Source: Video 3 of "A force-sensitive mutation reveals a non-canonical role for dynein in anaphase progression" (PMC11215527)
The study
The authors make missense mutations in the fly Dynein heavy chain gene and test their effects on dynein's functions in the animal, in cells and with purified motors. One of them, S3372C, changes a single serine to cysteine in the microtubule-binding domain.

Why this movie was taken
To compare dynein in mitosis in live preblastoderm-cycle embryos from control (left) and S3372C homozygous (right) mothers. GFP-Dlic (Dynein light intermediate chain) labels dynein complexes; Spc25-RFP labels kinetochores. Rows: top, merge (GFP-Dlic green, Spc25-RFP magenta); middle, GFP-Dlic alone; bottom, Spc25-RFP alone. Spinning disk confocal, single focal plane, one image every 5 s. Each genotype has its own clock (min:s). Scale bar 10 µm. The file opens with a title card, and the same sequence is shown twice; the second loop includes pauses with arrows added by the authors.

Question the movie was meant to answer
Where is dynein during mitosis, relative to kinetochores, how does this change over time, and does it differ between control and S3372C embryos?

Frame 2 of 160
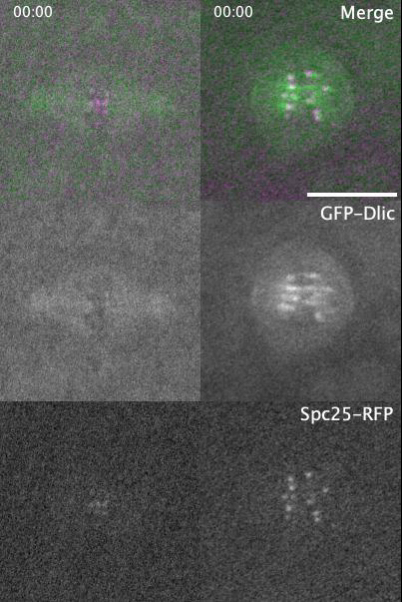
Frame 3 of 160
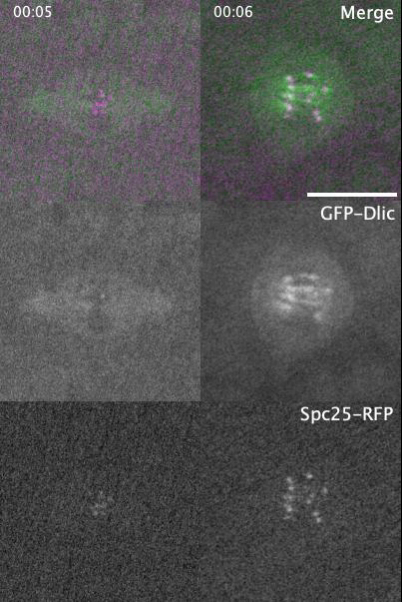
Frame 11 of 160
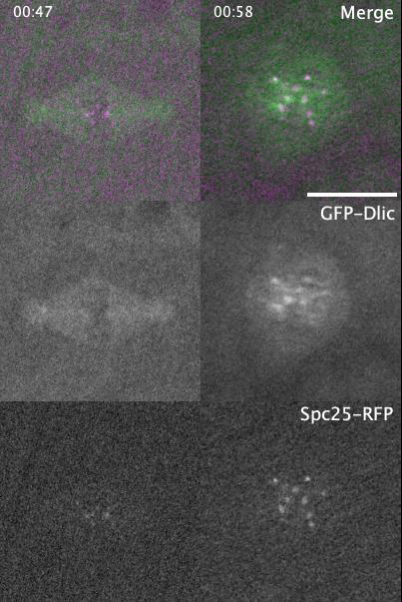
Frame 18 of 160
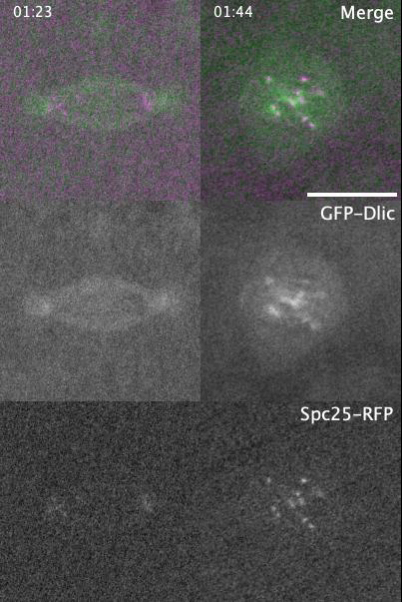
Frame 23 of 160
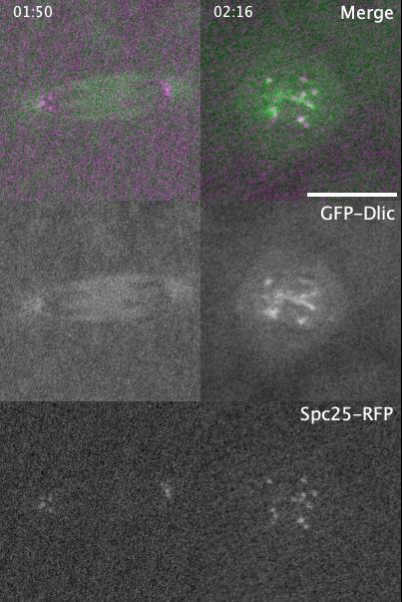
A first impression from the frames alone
Mutant dynein loads onto kinetochores but never clears, while the spindle stays without anaphase for over six minutes. The frames show GFP-Dlic on many Spc25 spots from 0:00 to 6:17, with no poleward separation of kinetochores. The control loses its last small kinetochore dynein spots by about 0:15 and completes anaphase and nuclear re-formation by about 3:29. A single serine-to-cysteine change in the microtubule-binding domain therefore leaves recruitment intact but is associated with failed clearance and failed anaphase. This is unexpected for a simple loss of microtubule binding, because GFP-Dlic also lies on spindle streaks. Inference: the mutant motor may engage microtubules but stall under the load it meets at kinetochores, so that stripping of checkpoint cargo fails. Persistent poor attachment that keeps recruiting dynein remains an alternative, and only one spindle per genotype is shown.

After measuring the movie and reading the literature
Mutant dynein stays on kinetochores of stuck spindles
In the one fly-embryo spindle filmed with a one-amino-acid change in dynein, the motor stays bright beside the chromosomes' attachment sites for over six minutes while the spindle never divides, as the authors themselves report and quantify in many spindles.

Against first: the cause cannot be tested in this movie, the reader's causal chain fails at its last link, and the observation is the movie's published result.

What is seen, in one mutant spindle. Dynein (GFP-Dlic) is enriched at kinetochores (Spc25) above a random-position null in 59 of 59 frames. By single spot it is 317 of 462 detections, so nearly a third are not clearly enriched at a given moment. Over six minutes kinetochore dynein falls 12.7%, but so do spindle dynein (12.4%) and Spc25 (13.9%), and the kinetochore-to-spindle ratio is flat. That is fading, not clearance. The unique sequence contains no frozen frames. In the one control, kinetochores go to the poles and nuclei reform. Its faint early dynein dots are visible, but they are off the brightest Spc25 pixels and later noise reaches similar values, so I cannot time their loss.

What is not seen. The mutant is already arrested at its first frame, so loading, and failure to clear after a normal metaphase, were not filmed. No other movie carries this marker. All three others show mutant spindles without anaphase, and the Rod movie shows persistent Rod.

The source paper reports it: all mutant embryos have strong kinetochore-region dynein, 22 spindles are plotted, and 57 of 60 movies show no progression. Its preprint counts 21 of 21 mutant embryos, 10 of 23 heterozygotes and 0 of 20 controls. The load idea is also theirs: the purified motor is normal unloaded but stalls at 2.9 rather than 4.3 pN, and Rod streams more slowly, though it still streams. The heterozygote effect, though small, speaks against accumulation being only a by-product of arrest. However, removing Mad2 leaves 81% of nuclei in metaphase, and a rod mutation also fails to rescue, so failed checkpoint stripping is not sufficient to explain arrest. Poor attachment is less likely because bundles reach kinetochores, but a subtle defect stays open. That dynein stalls at kinetochores in the embryo is inference.

One side observation: this spindle's two kinetochore columns stand about 3.1 um apart throughout, against about 1 um in the control and a published mutant mean near 0.95 um. Separated sisters, as in cohesion fatigue in human cells, are possible. Close axial pairs in 23 of 59 frames, one plane and one spindle weigh against building on it.

Verdict: real, intended, already published; low interest.

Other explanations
1. Accumulation wholly secondary to prolonged metaphase (about 20%). For: arrest precedes the movie; Spc25, Rod and Fzy also rise. Against: heterozygote effect. The deciding test, GFP-Dlic in arrested wild type, was not found in the passages and figures read.
2. Poor attachment keeps recruiting dynein (about 15%). For: brighter Spc25 and more variable inter-kinetochore distance. Against: microtubule bundles abut kinetochores and Spindly; authors leave a subtle defect open.
3. Display artefact or bleed-through (<3%). Against: streaks extend off Spc25 spots, 31% of Spc25 detections lack clear GFP, comparison is within the mutant panel.
4. Failed stripping as the sole cause of ARREST (a separate question from 1-3; <5%): mad2 and rod do not rescue.

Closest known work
Nearest: PMC11215527 (source, opened): same observation and same load idea, plus Mad2/Rod tests. Left as new: only a flat kinetochore/spindle GFP ratio over 59 frames in the authors' own spindle, which extends nothing.
PMC10418259 (preprint, opened): same; ectopic GFP-Dlic in 21/21 mutant, 10/23 heterozygous, 0/20 control embryos.
PMC4956306 (opened): human LIC2 depletion arrests metaphase with Mad1, Mad2, Zw10, BubR1 retained; subunit loss, not a motor that accumulates.
PMC6027351 (opened): Drosophila Spindly knockdown arrests early embryonic mitoses; adaptor loss.
PMC3149067 (opened): prolonged metaphase, including a Spindly mutant, gives uneven cohesion loss in human cells; bears on the wide spacing.

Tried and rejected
Frozen or repeated frames within 2-60: rejected. Saturation: rejected (0.002%). Misregistration: at most 1 px. Bleaching hiding clearance: ratio flat. Left/right asymmetry of kinetochore GFP: reverses by frame 58. GFP bridge between columns: 5.2 +/- 5.4 grey levels, not established. Rotated-spot control is not always near zero (up to 16.5 at frame 38), because spots are dense; replaced by the random-position null. My earlier wording 'no close axial pairs' was wrong and is withdrawn.

